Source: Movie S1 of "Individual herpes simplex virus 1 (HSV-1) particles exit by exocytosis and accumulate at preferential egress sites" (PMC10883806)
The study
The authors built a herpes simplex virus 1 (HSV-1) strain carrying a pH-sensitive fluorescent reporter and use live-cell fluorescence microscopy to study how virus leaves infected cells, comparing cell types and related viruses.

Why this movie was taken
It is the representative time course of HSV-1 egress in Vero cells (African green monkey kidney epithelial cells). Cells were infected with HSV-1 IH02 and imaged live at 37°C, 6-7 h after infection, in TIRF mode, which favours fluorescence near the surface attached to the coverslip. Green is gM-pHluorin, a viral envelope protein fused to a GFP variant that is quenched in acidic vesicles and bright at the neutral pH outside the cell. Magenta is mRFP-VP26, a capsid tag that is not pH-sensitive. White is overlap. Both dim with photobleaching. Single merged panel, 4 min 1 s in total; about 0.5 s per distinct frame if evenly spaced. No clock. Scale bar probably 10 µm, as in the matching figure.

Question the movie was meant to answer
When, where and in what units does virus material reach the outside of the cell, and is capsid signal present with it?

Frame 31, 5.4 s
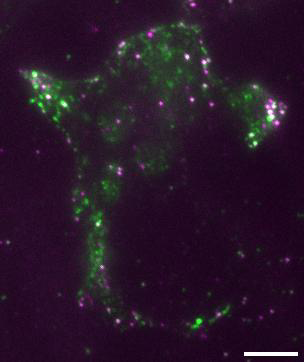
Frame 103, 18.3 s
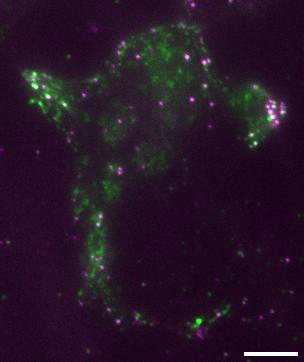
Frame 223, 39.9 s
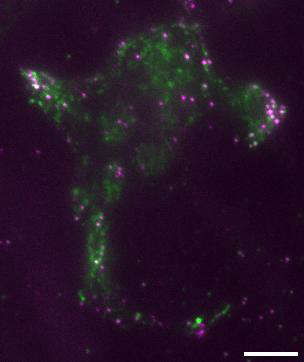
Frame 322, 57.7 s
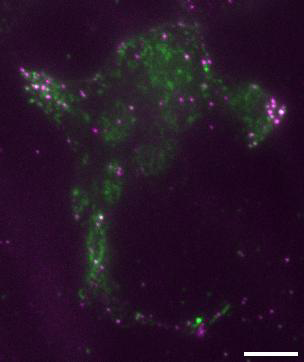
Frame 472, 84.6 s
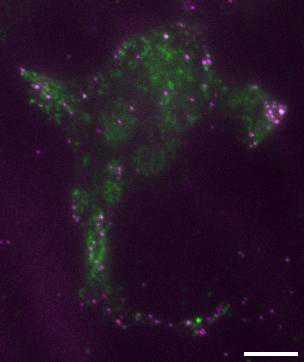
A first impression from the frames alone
Capsids sit at the cell surface for nearly 50 s before gM switches on. Seen: a VP26-rich spot at the protrusion base from about 17 s and another beneath the upper body from about 22 s stay nearly in place with little gM. gM then rises sharply at about 65 s and 71 s. A third spot, at the stalk top, waited about 35 s. Known: pHluorin unquenches when an acidic lumen neutralises, and the related pseudorabies virus typically pauses about 9 s before fusion (cited in the notes). Inference: some HSV-1 carriers in this Vero cell dock and wait for a slow priming or tethering step. Replacement of one particle by another during the wait is not excluded.

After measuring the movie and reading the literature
Some herpes particles wait 35-50 seconds before release
In one monkey cell, three herpes simplex capsids sat almost still near the cell surface for about 35 to 50 seconds before their envelope signal switched on, and shorter and longer waits of about 6 to 37 seconds were also seen in a pig cell; the cause of the wait was not tested.

Three tests would be needed for the full claim and are missing: a perturbation of tethering or fusion, the same measurement on pseudorabies virus, and uncompressed separate channels. The cause of the wait is therefore untested.

What is seen is narrower. In this Vero cell, 3 of 3 named capsid spots sat almost still before gM switched on: about 48 s at the protrusion base, 50 s near the top of the upper body and 35 s at the stalk top. Drift is negligible.

Was the waiting capsid the one released? Compression leaks green flashes into red pixels, so I summed red over the whole spot, which stays flat in 25 capsid-less events. In these three, gM rises first and the capsid signal only one to three frames later, by 26-70%. A newcomer should bring its capsid no later than its gM; a carrier that opens and then relaxes fits better, as in pseudorabies virus, where a 116 nm jump follows dequenching (PMC4256261). A search for an incoming capsid found none at two of the three sites, where it had detected the first arrival; at the protrusion base the test was blind. That site also held a fainter spot from the start, and the upper spot nearly vanished for one frame.

The order does not generalise. Across both movies, by half-rise, only 4 of 15 measurable events are gM-first, 8 tie and 3 are capsid-first; by onset 6, 3 and 3 of 12. Two of 13 testable events show newcomer-like activity. Ties cannot separate one particle from two at 0.54 s per frame.

Waiting itself is common. Capsid was in place before gM in 33 of 43 virion-type events in two cells, against 55 of 426 displaced samples. Among 21 datable waits with a capsid rise, 8 were 15 s or less and 7 were 30 s or more, one of these on a broken track. The PK15 median is 20 s (n=14), so waits above 10 s are not confined to Vero cells.

The source paper already reports single waits of 10 s in Vero and about 18 s in MRC5. It circles the three long waiters as virions without giving their waits, and its averaged curves show gM only. What remains new, in what I read, is the 35-50 s tail and the spread: a new case of a known kind, from one cell of each type.

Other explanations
1) Replacement or addition of a second virion. For: red rises x1.2-3.7 in 19 of 22 S2 events with prior red; 3 events are red-first, as a newcomer predicts; 2 of 13 show ring activity just before gM; site C receives another capsid at about 110 s; B has a one-frame dip; A has a resident spot. Against: in A-C gM leads red; no newcomer at B or C in a test that detected their first arrivals. About 15-25% for A-C, about 30% for typical S2 events. Ties within 0.54 s cannot decide.
2) A light particle fuses beside a parked capsid. For: gM is initially alone; a few events have no red rise (266,105; 286,109 in S1; three in S2). Against: capsid brightening and shift in A-C; displaced-site rate 13% against 77%. About 5-8% for A-C; likely for some no-rise events.
3) Codec leakage creates the red rise. Real at single pixels (simulation; the simulation also leaks into integrated red at the lowest quality with chroma subsampling), but flat in 25 green-only events. Under 5% for the integrated signal.
4) Ordinary scatter around a 10-18 s wait. Not excluded: 8 of 21 waits are 15 s or less, S2 median 19-20 s. The long tail is real for A-C, but a distinct slow class is not shown.

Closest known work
Nearest, opened: PMC10883806 (source), single HSV-1 waits of 10 s (Vero) and about 18 s (MRC5). Same phenomenon; left as new are the 35-50 s events and a spread over 21 datable events in two cells.
PMC4256261 (opened): PRV in PK15, pause about 9 s, gM first, then a 116 nm jump. Same sequence; differs in virus and in giving one approximate value.
PMC11406995 (opened by keyword): HSV-1 and Rab6a; Rab6a rises gradually before exocytosis in a majority of events; no capsid waits in the passages returned.
PMC4959669 and PMC11023632 (opened by keyword): PRV constitutive secretory exit; no waits in the passages returned.
PMC10002666 (preprint of source) seen in search only. PMC2175107 could not be opened.

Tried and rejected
Peak red doubling first suggested replacement; part is codec leakage. Difference images were inconclusive because of chroma halos. Drift and duplicate frames rejected. Added on review: onset order, newcomer ring, centroid shift and gap tests on 21 datable events; these narrowed the gM-first claim to A-C and flagged gappy tracks (113.4, 207.4 and 35.1 s in S2). Withdrawn from the first version: that nearly every PK15 event supports the same-particle reading, that the source reports only a 10 s wait, and the S1 median of 37 s as a headline.

